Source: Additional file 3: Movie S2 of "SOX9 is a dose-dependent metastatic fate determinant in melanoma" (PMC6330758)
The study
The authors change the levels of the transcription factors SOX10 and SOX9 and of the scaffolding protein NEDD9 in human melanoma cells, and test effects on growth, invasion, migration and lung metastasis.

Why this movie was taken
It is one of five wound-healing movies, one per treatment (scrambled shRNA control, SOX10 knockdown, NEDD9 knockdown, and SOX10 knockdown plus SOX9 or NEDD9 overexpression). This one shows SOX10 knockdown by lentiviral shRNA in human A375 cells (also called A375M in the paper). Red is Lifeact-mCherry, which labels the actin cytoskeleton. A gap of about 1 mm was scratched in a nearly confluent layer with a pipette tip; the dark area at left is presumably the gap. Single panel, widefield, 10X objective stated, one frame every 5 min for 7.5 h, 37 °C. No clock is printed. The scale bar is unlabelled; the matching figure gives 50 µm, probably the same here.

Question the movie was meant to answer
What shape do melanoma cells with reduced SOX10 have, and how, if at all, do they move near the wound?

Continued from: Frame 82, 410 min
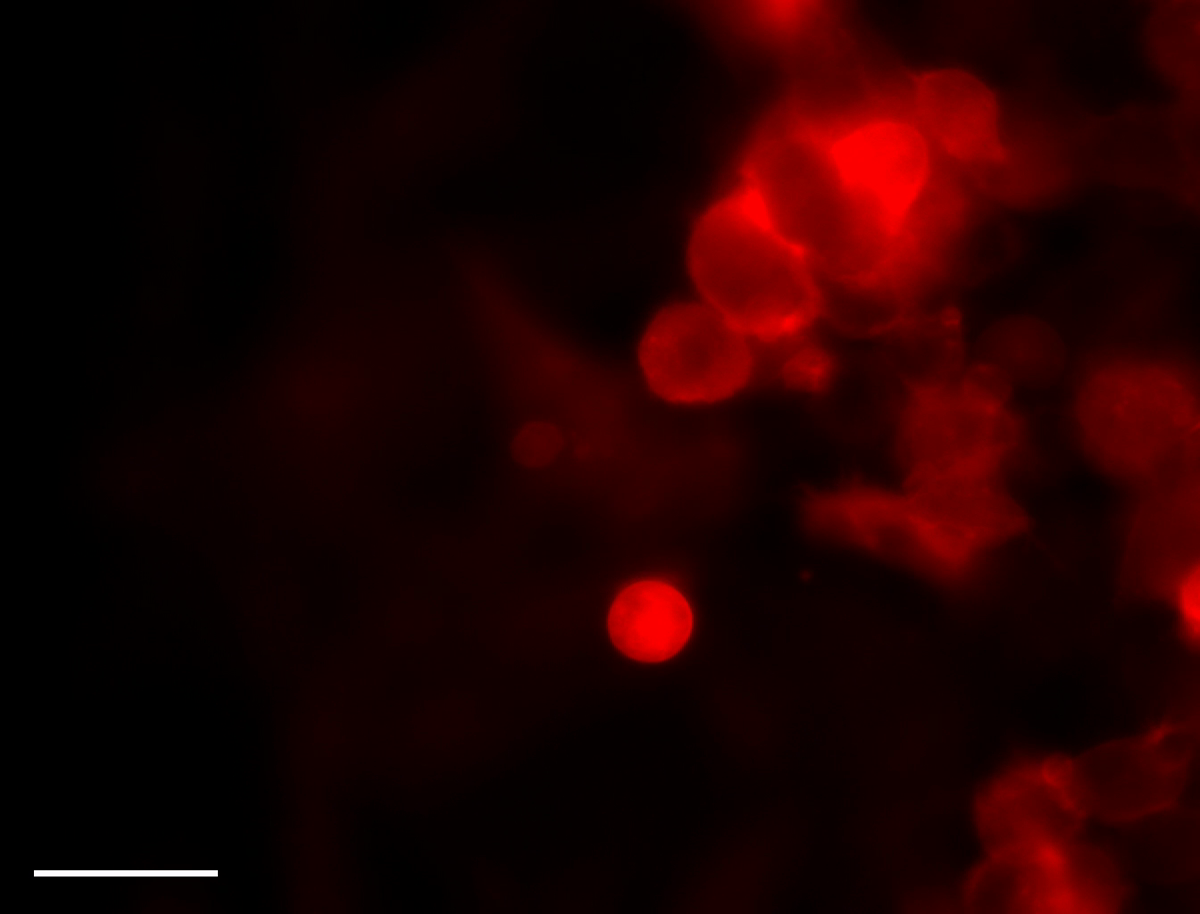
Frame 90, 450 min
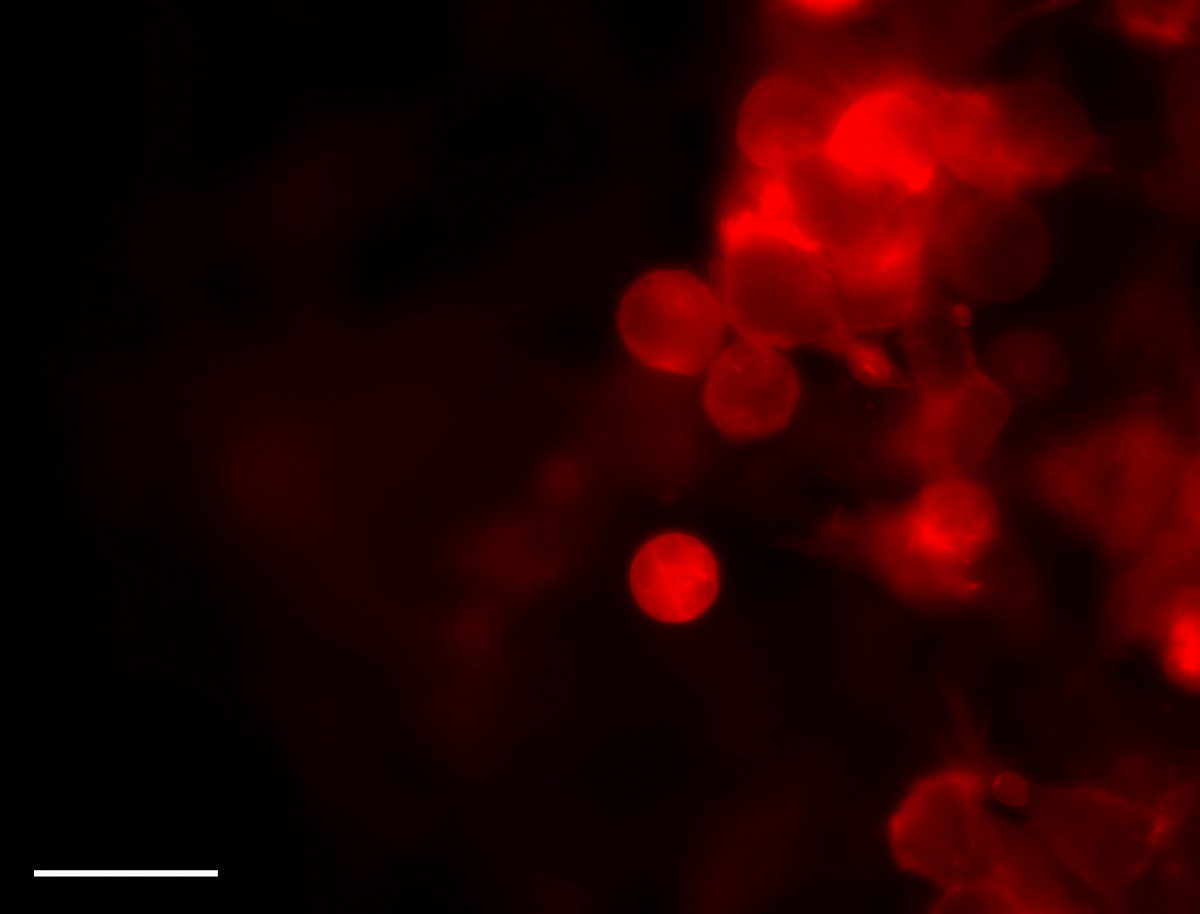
The melanoma cells end the movie still cycling between brief protrusion and rounding, and among the bright cells only one advances steadily. That cell, lowest at the margin, moves its edge about 20–25 µm gapward, broad and rimmed with actin rather than led by a thin process, so the dimmest cells are not the only invaders. The faint tapering edge that pushed out from 394 min reaches its farthest by 415–420 min, then loses its distinct tip but keeps its ground to the end, while the broad faint area behind it brightens and gains roughly 20–25 µm. Spreading and thickening fit, though refocusing may add to the brightening.

The teardrop elongates again, then rounds by 445–450 min. A new sphere sharpens beneath it and its round neighbour; no furrow shows, so emergence is likelier than division. The flattened cell re-extends its gapward point until 435 min, then loses it as a rounded body overlies it. The small knob moves about 12 µm inward after 435 min, stretched between threads, consistent with tether tension. Internal actin strands appear in the smooth sphere, but it drifts inward without spreading.

The bright SOX10-depleted cells here stay motile yet rarely hold a front, whereas the faint flat layer has kept most of its gain; this movie alone cannot assign either behaviour to SOX10.

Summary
These A375 cells face open space with working actin and contractile machinery, but the movie shows two populations. In general, a crawling cell must polymerise actin at its front, grip the substrate, contract and release its rear. The bright, sharp cells begin mostly rounded (0 min), then loosen as cells part and flatten (46–96 min). By 177 min one is a spindle reaching gapward while another blebs around a condensed core; the spindle's strand fails by 233 min. From 238 to 268 min some rounded cells flatten or elongate, so rounding is reversible. Teardrop, spindle and triangular forms follow (293–349 min), but several protrusions withdraw by 379 min and many cells are round again by 450 min. The bright margin ends roughly 60–90 µm farther into the gap. Beneath and ahead of it, a faint, blurred sheet, probably flat cells below the focal plane, advances about 150 µm by 349 min, averaging 0.4 µm/min, then stalls until a faint edge pushes on from about 389 min. A round cell low at the margin moves only about 25 µm from 96 to 410 min, so uniform field drift cannot explain these gains.

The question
This movie answers partly. The sharply seen SOX10-depleted cells are predominantly rounded, with some teardrop, spindle and concave triangular cells. They move mostly individually, with intermittent narrow protrusions, rear retraction and turning back, and some of their displacement may be riding on the sheet. The sheet moves more persistently and sheds one elongated cell that crawls away alone (313–369 min). In the scrambled-control movie, cells are instead flat, spread and spiky-edged, rounding mainly around an apparent division; cells with SOX9 added back also look flat. That supports more rounding after SOX10 knockdown, with one caution: here the focus lies high, on rounded cells, and flat cells beneath are blurred, so their share is underestimated. The control's edge advanced roughly 80–100 µm on a comparable measure, so this pair of fields shows no slowing. In mouse B16F10 melanoma cells, Sox10 siRNA reduced migration (PMC3283624), whereas SOX10 loss has also been linked to invasive states (PMC11293458). Replicate fields, tracking and confirmed knockdown in each cell are needed.

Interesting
First, the blebbing cell smooths into a sphere yet shifts about 100 µm gapward between 177 and 349 min, then drifts back. It could be amoeboid, carried by a flat neighbour, or slowly dying; I am unsure. A caspase reporter, confocal stacks and ROCK inhibition would help separate these.

Second, a small actin-containing knob, with threads on both sides at 329–349 min, recoils about 33 µm by 374 min along the inward one. An elastic tether is likely, at moderate confidence, but whether the knob is a cell or a fragment is unclear. Nuclear and membrane labels, plus laser cutting of the thread, would test this.

Third, the dimmest cells lead (177, 268, 349 and 415 min). Flatness and defocus are the likeliest reasons, but low Lifeact or weaker knockdown remain possible. Mesenchymal cells depend on Rac and rounded amoeboid ones on Rho–ROCK (PMC2941746), so confocal imaging with a volume dye, and SOX10 staining after tracking, could show whether the two layers differ in knockdown or only in attachment.

